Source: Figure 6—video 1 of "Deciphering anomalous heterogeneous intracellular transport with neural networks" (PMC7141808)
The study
The authors train a neural network on simulated random tracks so that it can estimate, from short stretches of a track, how persistent or anti-persistent the motion is. They apply it to endosomes and lysosomes tracked automatically in living human MRC-5 lung fibroblasts.

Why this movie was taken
It is an example of the raw recordings used for tracking one of three organelle classes (the others are GFP-SNX1 endosomes and dye-stained lysosomes). The MRC-5 cells stably express GFP-Rab5 at low level; Rab5 is a small GTPase on the cytosolic face of early endosomes, so the GFP signal (grey, single channel) marks these. No drug treatment is mentioned. Single panel, live widefield fluorescence, 100x objective, 37 °C. Field of view 62.88 × 62.88 µm (600 × 600 pixels, about 0.105 µm per pixel). Cells were recorded as streams of 20 ms exposures for 17 s; playback is in real time. The file has 482 frames, so the exact interval between its frames is unsure. No clock or scale bar is visible in the frames supplied.

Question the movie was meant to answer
How do GFP-Rab5-labelled endosomes move, and does their movement depend on where they are in the cell?

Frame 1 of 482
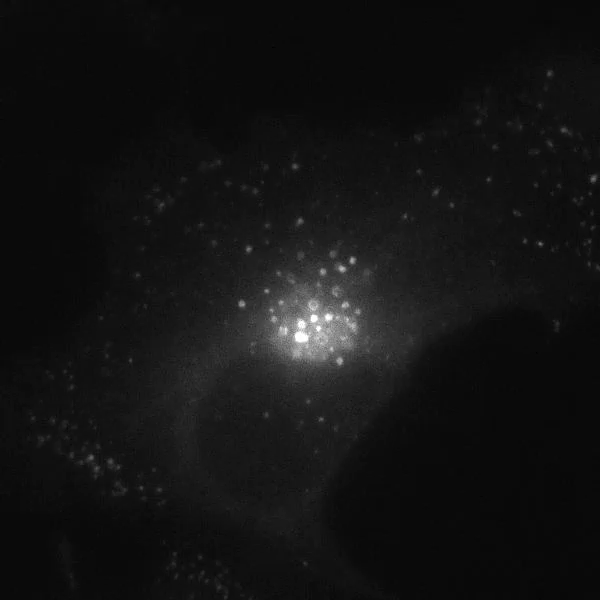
The MRC-5 fibroblast is sorting internalised cargo in early endosomes, which it marks with Rab5. In its GTP-bound form Rab5 sits on the cytosolic face of the membrane and recruits tethers such as EEA1, so that incoming vesicles fuse; in its GDP-bound form it is extracted back to the cytosol. Work in other cells shows that dynein carries early endosomes along microtubules toward the centrosome and kinesins carry them outward, with runs broken by long stretches of confined jiggling in the crowded cytoplasm. The recording asks how these motions mix, and whether the mix changes between cell centre and edge.

At the start, the endosomes are already spatially sorted. The largest and brightest crowd beside the nucleus, the dim oval that excludes most signal, probably around the centrosome, where dynein would deliver them and fusion would enlarge them. A few appear as rings, as expected for Rab5 on the membrane around an unlabelled lumen, although defocus can also make rings. Small, dim endosomes are scattered through the outer cytoplasm and in dense groups far from the nucleus, some perhaps in neighbouring cells; these are probably younger. The haze around the juxtanuclear cluster probably combines cytosolic GFP-Rab5 with out-of-focus endosomes in the thicker cell centre. One frame cannot yet show which endosomes are moving.

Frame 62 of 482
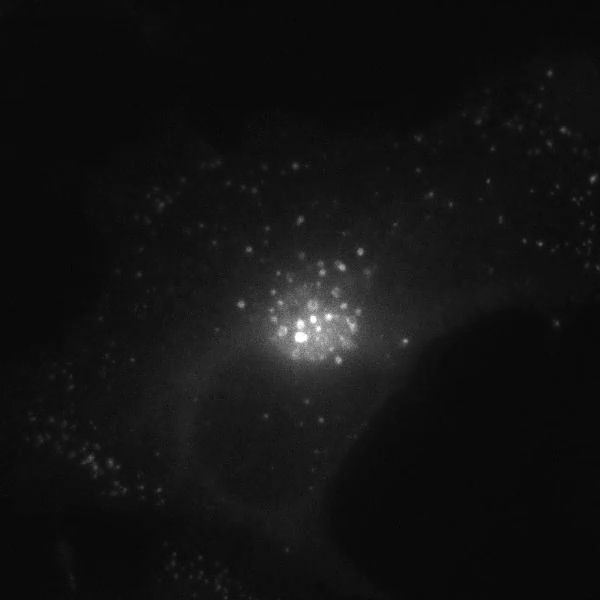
Over about 2 s, if the 482 frames span the full 17 s, a minority of early endosomes make directed runs while most stay confined. The longest runs lie away from the cluster. In the outer cytoplasm, one small endosome travels nearly 7 µm inward in about 1.9 s, a speed that fits dynein; another moves nearly 5 µm the opposite way, past the nucleus and away from the cluster.

Near the cell margin beside the nucleus, one endosome moves outward, reverses, then covers roughly 2 µm inward in about 1 s to meet a second. They end as one brighter spot. The return run probably reflects dynein taking over from a kinesin; the meeting could be tethering, fusion or simple overlap.

At the outer rim of the juxtanuclear cluster, one endosome pauses, then shifts about 1 µm away from the nucleus, while a dimmer neighbour moves about 1.5 µm the other way and stops beside another endosome. Traffic therefore runs in both directions.

The large, bright endosomes deeper in the cluster barely move. Crowding, tethering or opposing motors could hold them, so being clustered near the centre does not require continuous inward transport.

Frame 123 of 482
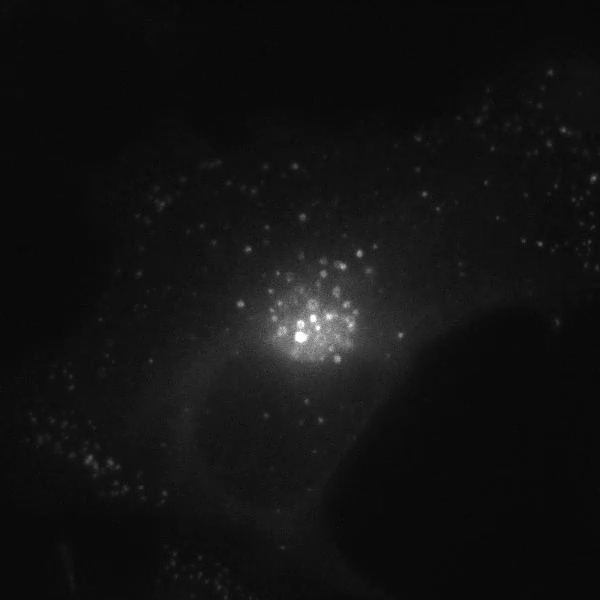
The motors keep switching direction on the endosome near the cell margin. It runs about 2 µm inward toward the juxtanuclear cluster in just over 1 s, stalls briefly, then goes about 1.3 µm back outward. The reversal probably reflects a change in which of the bound motors, dynein or kinesin, dominates; purified dynein and kinesin-3 on artificial vesicles are enough to produce such runs, pauses and reversals (PMC10662051). It returns slightly to one side of its inward path, so it may have changed microtubule, or its track may have shifted. Because it travels as one spot and leaves no visible partner behind, the earlier meeting now looks more like fusion or tethering than simple overlap.

Other endosomes keep one direction. In the outer cytoplasm, one follows a curved path nearly 6 µm inward over the 2 s, and the one leaving past the nucleus goes almost 6 µm farther. On the outer side of the cluster, a small endosome covers about 3.6 µm inward in 1.6 s and stops about 1.5 µm short of a brighter one, probably delivered by dynein.

The large endosomes in the core still only jiggle, and most in the distant groups also stay put. Being peripheral therefore does not by itself make an endosome mobile.

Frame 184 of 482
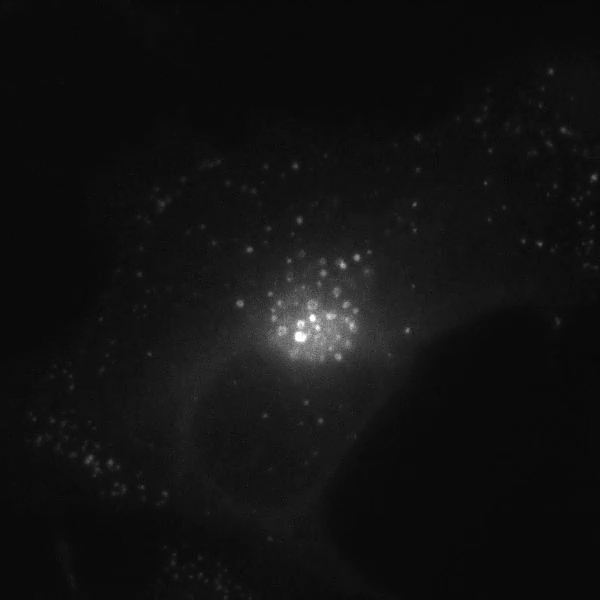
Dynein probably drives most of the traffic now: four endosomes outside the cluster run more than 4 µm inward in about 2 s. Two of them travel side by side for about 5 µm, perhaps on neighbouring microtubules, while other endosomes close by hold still. In HeLa-derived cells, 85–98% of long inward movements of Rab5 endosomes need dynein (PMC3167862).

Two other neighbours in the outer cytoplasm move toward the cluster in separate bursts. Both creep inward at first. One then covers about 1.2 µm in roughly 0.7 s and slows, while the other sprints about 2 µm in a similar time, for a total of some 3 µm. Their different timing, like the still endosomes between runners, suggests that motors engage on each endosome individually; a shared flow of cytoplasm would carry all together.

The endosome near the cell margin resumes its outward run, gaining about 1 µm in about 1 s, then stalls with a slight retreat, probably as kinesin loses its advantage. At the cluster's outer rim, another endosome waits, then moves about 1.5 µm away from the nucleus.

The large core endosomes hold their places, as do most in the distant groups. Mobile endosomes can therefore pause before running, so a short observation could wrongly class them as immobile.

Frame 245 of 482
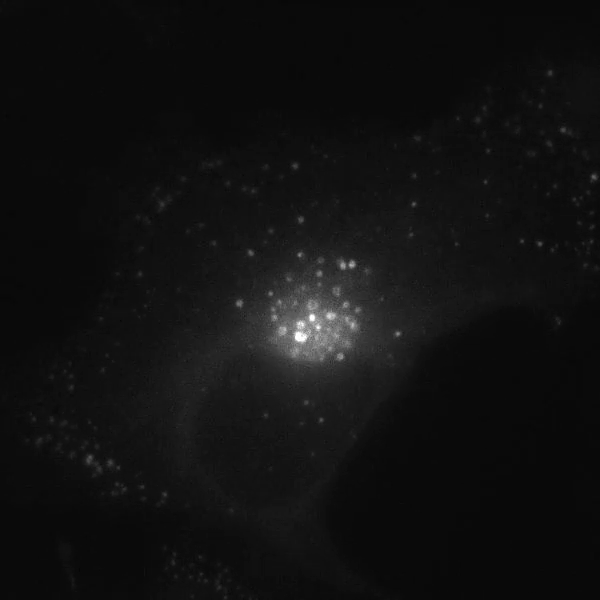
Transport now brings early endosomes into contact at the outer rim of the juxtanuclear cluster. A small endosome travels about 1.5 µm along the rim in roughly 0.7 s and reaches a dimmer, ring-like one. The pair stays together for more than 1 s, which a chance crossing would make less likely. Rab5 effectors such as EEA1 may have tethered them.

The endosome that had stopped short of a brighter one nearby closes the gap by about 7 s. They become a single spot whose brightness roughly equals the sum of the two, and it stays single as it drifts about 1 µm, slowly and steadily, to within about 1 µm of another bright endosome. Soon after the first contact, another small endosome runs nearly 4 µm inward and reaches the same spot. Fusion or tight docking fits, although this resolution cannot show whether the membranes joined. The two bright endosomes themselves remain separate.

Farther out, one endosome runs over 4 µm inward, and another crosses about 6 µm above or below the nucleus toward the cluster. The endosome near the cell margin pauses for about 1 s and then moves roughly 1 µm inward, probably as dynein regains the advantage. Its repeated reversals have carried it back and forth with little lasting progress. The large core endosomes still hold their places.

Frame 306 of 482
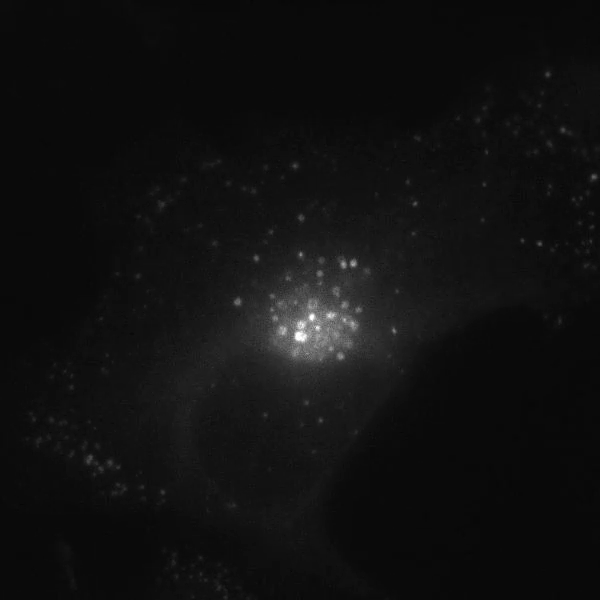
Fewer early endosomes run in these roughly 2 s, but those that do still sprint. In the outer cytoplasm, one continues about 5 µm inward at roughly 2.5 µm/s. Another covers about 3.5 µm inward in 0.8 s, then halts beside a brighter endosome and stays there. On the opposite side of the cluster, one that had hardly moved since the recording began runs more than 4 µm inward in about 1.3 s, and the one crossing the nuclear region goes another 4 µm to the cluster's edge. Long immobility therefore does not mean that an endosome lacks motors or a track.

One endosome that had travelled more than 10 µm inward reverses and goes nearly 2 µm back outward, probably as kinesin gains the upper hand. Slow movement coexists with these runs: on the outer side of the cluster, one stays nearly still for about 0.7 s, then moves steadily inward by about 0.8 µm in just over 1 s, as dynein might against drag or opposing kinesins.

The endosome near the cell margin gains only about 0.5 µm inward. At the rim, the two bright neighbours remain about 1 µm apart, so proximity alone has not led to docking. The large core endosomes stay confined.

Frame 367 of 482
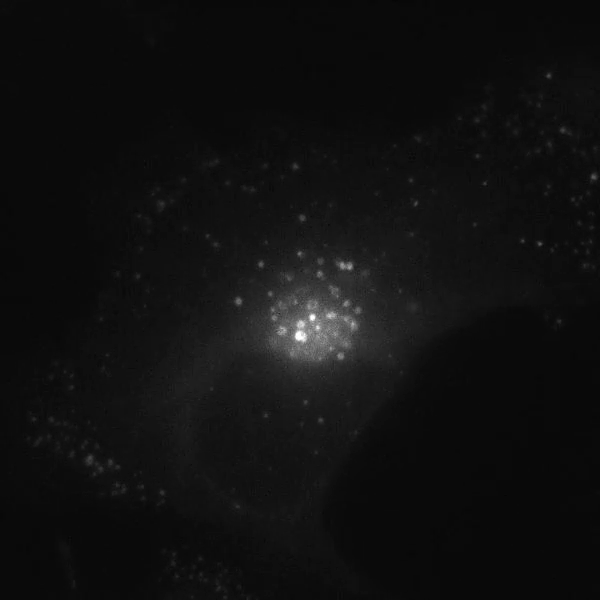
Early endosomes now move both into and out of the cluster. Probably on dynein, one runs about 4.5 µm inward in roughly 1.5 s on the cluster's outer side, passing close to two others without being held, while another at the rim goes about 2.5 µm outward, probably on a kinesin. Others are slower: one creeps about 0.9 µm inward with little doubling back, a dim one gains about 1.4 µm, and two in the outer cytoplasm end about 1 µm nearer the cluster while one lying between them stays put, again favouring motors acting on each endosome over flow.

The endosome near the cell margin moves about 1 µm in 0.7 s and fades to a blur, but the blur can be followed without a break as it travels about 2 µm outward again. It has therefore probably been carried along a microtubule that leaves the focal plane.

At the rim, a small endosome drifts about 1 µm and reaches a ring-like one, whose outline becomes irregular as they touch, probably by tethering or the start of fusion.

The bright rim pair approaches, separates and approaches again, between about 0.8 and 1.1 µm apart, so it still has not clearly docked. The large core endosomes remain confined.

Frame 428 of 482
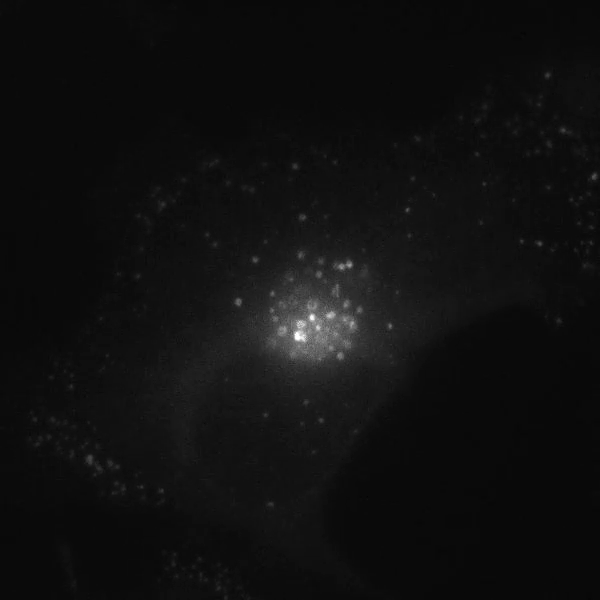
Directed runs continue. The endosome near the cell margin comes back into focus as it advances about 3 µm toward the juxtanuclear cluster at roughly 2 µm per second, then stops. Having been followed as a blur, it is almost certainly the endosome that faded earlier, so it has reversed again; probably a sustained dynein run also carried it back through the focal plane.

At the far side of the nucleus, another endosome runs about 3 µm alongside the nuclear edge, mostly in the middle of the interval, so not all transport aims straight at the cluster. In the outer cytoplasm, one small endosome covers about 3.5 µm inward in under 2 s and another moves about 1 µm and then halts, while one at the cluster's rim drifts nearly 0.8 µm outward.

The ring-like rim endosome that a small one had just reached changes shape: the two round up together, then become elongated to about 1.4 µm, with a narrow point directed away from the nucleus. The small endosome may have fused or stayed attached, and motors may be pulling on the joined membrane. The bright rim pair pivots without clearly docking, and the large core endosomes remain confined.

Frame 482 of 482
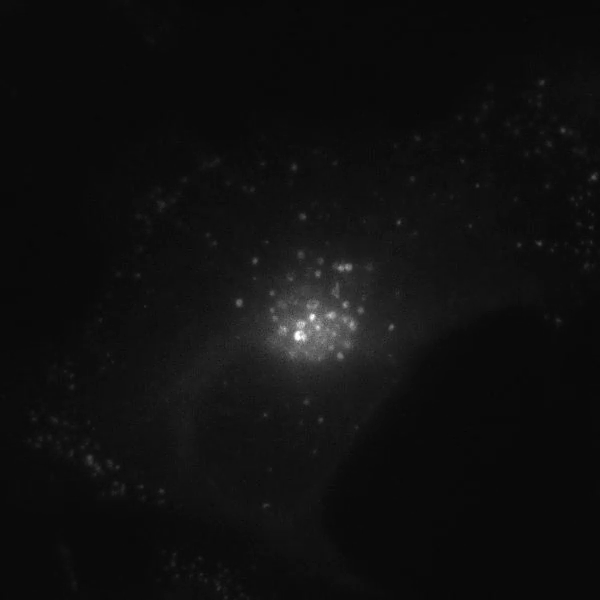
Dynein probably draws more early endosomes inward as the recording ends, by both runs and slow drift. In the outer cytoplasm, one runs nearly 4 µm inward at over 2.5 µm per second after passing a stationary endosome that does not capture it, so contact alone does not stop transport. Another covers about 1.5 µm at a steadier pace and a dimmer one gains about 1.1 µm, while others in the distant groups stay put. At the cluster's rim, a small endosome moves about 2 µm toward the core. The endosome near the cell margin does not resume its long run: it shifts about half a micrometre, dims and returns, probably tethered or held by opposing motors while moving slightly through focus.

The elongated rim endosome persists, tapering away from the nucleus, well over 3 s after the small one reached it. That makes a chance crossing unlikely; the point could be the attached endosome or a tubule drawn from the joined membrane. The bright pair stays about 0.9–1 µm apart without clearly merging.

Throughout the 17 s, the large core endosomes remain confined, each staying within about half a micrometre, while the clearest runs occur outside the core. Location therefore influences movement, but immobile peripheral endosomes show it does not decide it alone.

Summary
Early endosomes carrying GFP-Rab5 sort internalised cargo. Known microtubule motors move them: dynein toward the centrosome, mostly kinesins outward. In this fibroblast the largest endosomes crowd beside the nucleus, probably around the centrosome, and smaller ones scatter outward.

Times assume that the 482 frames span 17 s. Throughout, a minority of endosomes outside the cluster ran 2–7 µm in 1–2 s, a speed that fits motors, while most stayed confined. About five in six clear movements went toward the cluster. Runs were roughly half as frequent after about 8.6 s as before, but never stopped; chance, fading signal or an effect of the continuous light could explain this. One endosome near the cell margin reversed repeatedly and briefly left focus around 12–13 s. At the cluster's rim, small endosomes reached larger ones and stayed with them: two meetings at about 7 s, and another at about 13 s, after which a ring-like endosome became elongated. The large core endosomes stayed confined throughout. Fusion is plausible but was not resolved.

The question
Partly. GFP-Rab5 endosomes alternate between confinement, slow directed drift and fast runs, mostly inward but in both directions. Movement depends on position, but not as a simple centre-to-edge gradient. Among automated tracks of at least 2 s, a 1.5 µm move within about 2 s was made by about 4% starting within 5 µm of the cluster centre (2 of 54), about a third of those 8–25 µm away (43 of 126), and about 6% farther out (7 of 125). Mobility thus peaks in the cytoplasm between the core and the distant groups. Core endosomes are also larger, so size and position are confounded; haze could hide small mobile endosomes there, some distant groups may belong to other cells, and fast movers are split into several tracks. One cell for 17 s gives no persistence values; those need tracks from many cells. In HeLa-derived cells, dynein drives 85–98% of long inward Rab5-endosome movements (PMC3167862), which fits the inward bias here.

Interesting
1. A small endosome reaches a ring-like rim endosome by frame 367; the joined structure then elongates and tapers away from the nucleus until the end. The contact and the shape change are clear. Whether the membranes fused, and whether the point is a tubule drawn out by motors or the attached endosome, is a guess. Imaging with SNX1 or a recycling cargo at higher resolution, with and without nocodazole, would test this.

2. A bright rim endosome gains a small partner at about 7 s, and their summed brightness is kept, as expected for fusion or tight docking. It then drifts toward a second bright endosome but stays about 0.8–1.1 µm from it for the remaining 8 s. Rab5 endosomes therefore do not merge with every neighbour. Mixing of differently labelled cargo, and EEA1 depletion, would show whether fusion occurred and why the bright pair held apart.

3. The endosome near the margin reverses repeatedly, once returning slightly to one side of its inward path and once travelling out of focus and back. It can be followed throughout, so the reversals are clear; alternating opposing motors, perhaps with a microtubule switch, is a guess. Labelled microtubules and acute dynein or kinesin inhibition could distinguish track switching from motor competition.

